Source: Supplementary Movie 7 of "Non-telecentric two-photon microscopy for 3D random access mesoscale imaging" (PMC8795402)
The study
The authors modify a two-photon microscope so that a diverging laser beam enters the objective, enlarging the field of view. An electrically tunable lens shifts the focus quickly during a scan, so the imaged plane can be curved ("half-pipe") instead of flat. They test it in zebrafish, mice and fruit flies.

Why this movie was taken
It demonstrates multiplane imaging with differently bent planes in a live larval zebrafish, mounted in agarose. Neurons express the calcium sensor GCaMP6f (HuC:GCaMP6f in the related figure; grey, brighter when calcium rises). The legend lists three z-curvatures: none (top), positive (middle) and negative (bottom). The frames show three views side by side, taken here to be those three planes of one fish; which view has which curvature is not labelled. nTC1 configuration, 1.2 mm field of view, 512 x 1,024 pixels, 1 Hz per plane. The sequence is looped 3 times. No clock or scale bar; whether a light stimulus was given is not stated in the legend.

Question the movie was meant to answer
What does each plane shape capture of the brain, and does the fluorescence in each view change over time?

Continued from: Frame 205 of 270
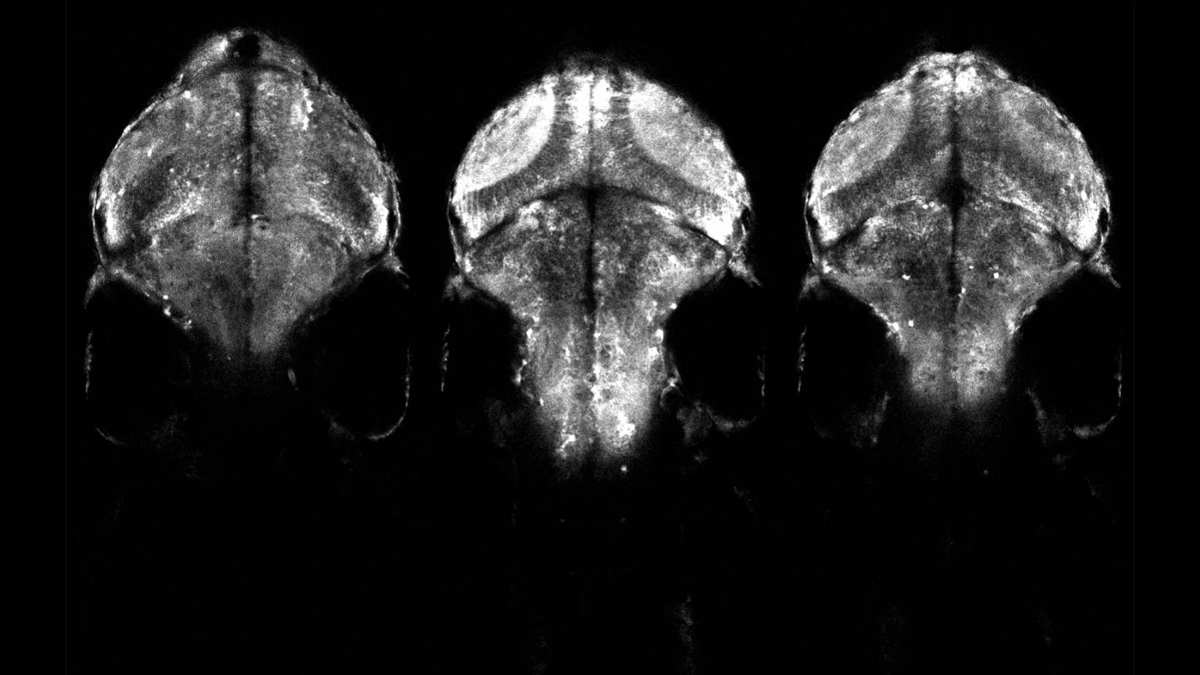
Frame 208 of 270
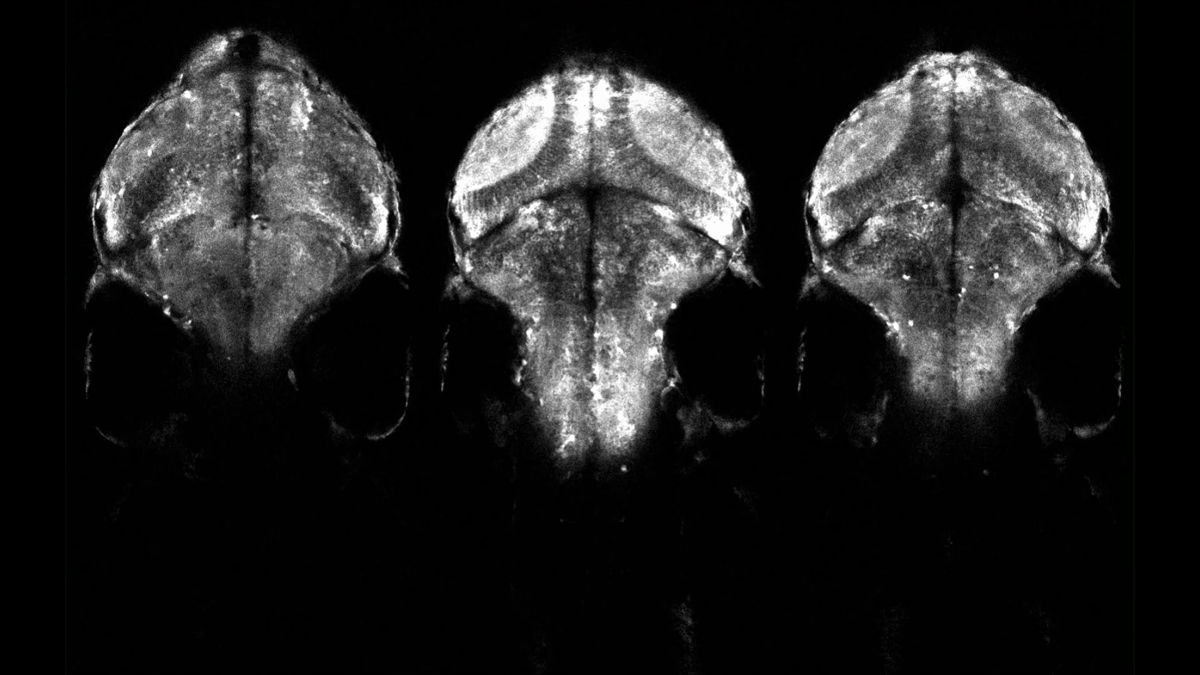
The cerebellar group gains a little signal as the hindbrain finishes settling. Several of its cell bodies in the middle view brighten modestly, and the matching spots in the right view do the same, so a rise in calcium is likelier than a focus change in one plane. Whether a new bout follows cannot be known, because the recording stops within a few frames of this point.

Elsewhere calcium is near baseline. In the middle view the lateral bands have returned to their level before the burst, the outer cerebellum loses the last of its excess, and the compact cells at the rear of the hindbrain keep about the same brightness, so they do not quiet here. The left view's faint lateral signal also fades. The otic rims and bright cells along the hindbrain edge stay put, and the tectal neuropil does not change.

This is the same scan as frame 148, near the end of the second of three equal passes that run from frame 91 to 270.

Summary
Neurons in this larval zebrafish brain take up calcium when they fire, and GCaMP6f brightens. Most tissue stays near baseline while local populations rise and fall. Frames 1 to 90 are a black title sequence; frames 91 to 270 are one recording of 60 frames shown three times without change. It holds 19 distinct three-plane scans, nearly all of them displayed for three frames, so three frames are one time step, about three seconds if the planes take turns.

Within the recording, a one-sided cerebellar group behind the tectum rises by frames 97 to 100, stays active until about 121, falls at 124 to 127 and recovers weakly at 133 to 139. Tectal neuropil is raised in the right and left views between about 100 and 115, then drifts down. A first hindbrain burst appears at 115 on the side opposite the cerebellar group in the right view, is seen on both sides in the left and middle views at 118 and is mostly gone by 121. A weak bilateral event follows at 127. A second, stronger burst at 142 includes the outer cerebellum and has mostly faded by 145. A shared motor-related drive could link cerebellum and hindbrain, but no behaviour was recorded.

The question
The movie answers it largely. Its title text lists the planes in order, read here from left to right. The upward-curved middle plane takes in tectal neuropil, the striped cell-body layer, cerebellum and the longest stretch of hindbrain; the flat right plane reaches less hindbrain; the downward-curved left plane crosses deeper midbrain and loses the hindbrain early. The planes' exact depths are not given.

Fluorescence clearly changes in every view: the middle at 100, 118 and 142, the right at 115 and 142, the left at 103 to 115 and at 118. Stable tectal signal during the bursts supports local calcium activity. Everything from 151 onward is replay and is not independent evidence.

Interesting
First, the brain is displaced very slightly in just three scans, one in each view, and in all three a hindbrain burst is at its height in that view. This fits motor attempts that move the head. Confidence is moderate, because only two bursts occur and bright new signal can disturb the measurement. Tail and eye tracking during imaging would test it.

Second, the dominant side is not fixed. The first burst starts opposite the cerebellar group in the flat plane but is slightly stronger on the group's side in the deep plane; the second favours the opposite side in the middle plane and the group's side in the flat plane. Planes scanned in turn may have caught activity switching sides, or they cut different parts of one active circuit. In other larval zebrafish, hindbrain populations bias successive turns to the left or right (PMC4841782), but the cells here are not identified. Confidence is high for the difference between planes and low for its cause. Faster volumetric imaging would separate time from depth.

Third, the cerebellar group stays raised for about eight scans, whereas each burst lasts one or two, and the tectal neuropil sinks by several percent over the recording while medial hindbrain of similar brightness stays level. Sustained firing in the cerebellum and a slowly fading response in the tectum, perhaps to the start of scanning, could explain this. Slow drift of less than half a display pixel is a weaker alternative. Confidence is moderate for the time courses and low for their causes; recording before and after scan onset, with a calcium-insensitive marker, would test them.

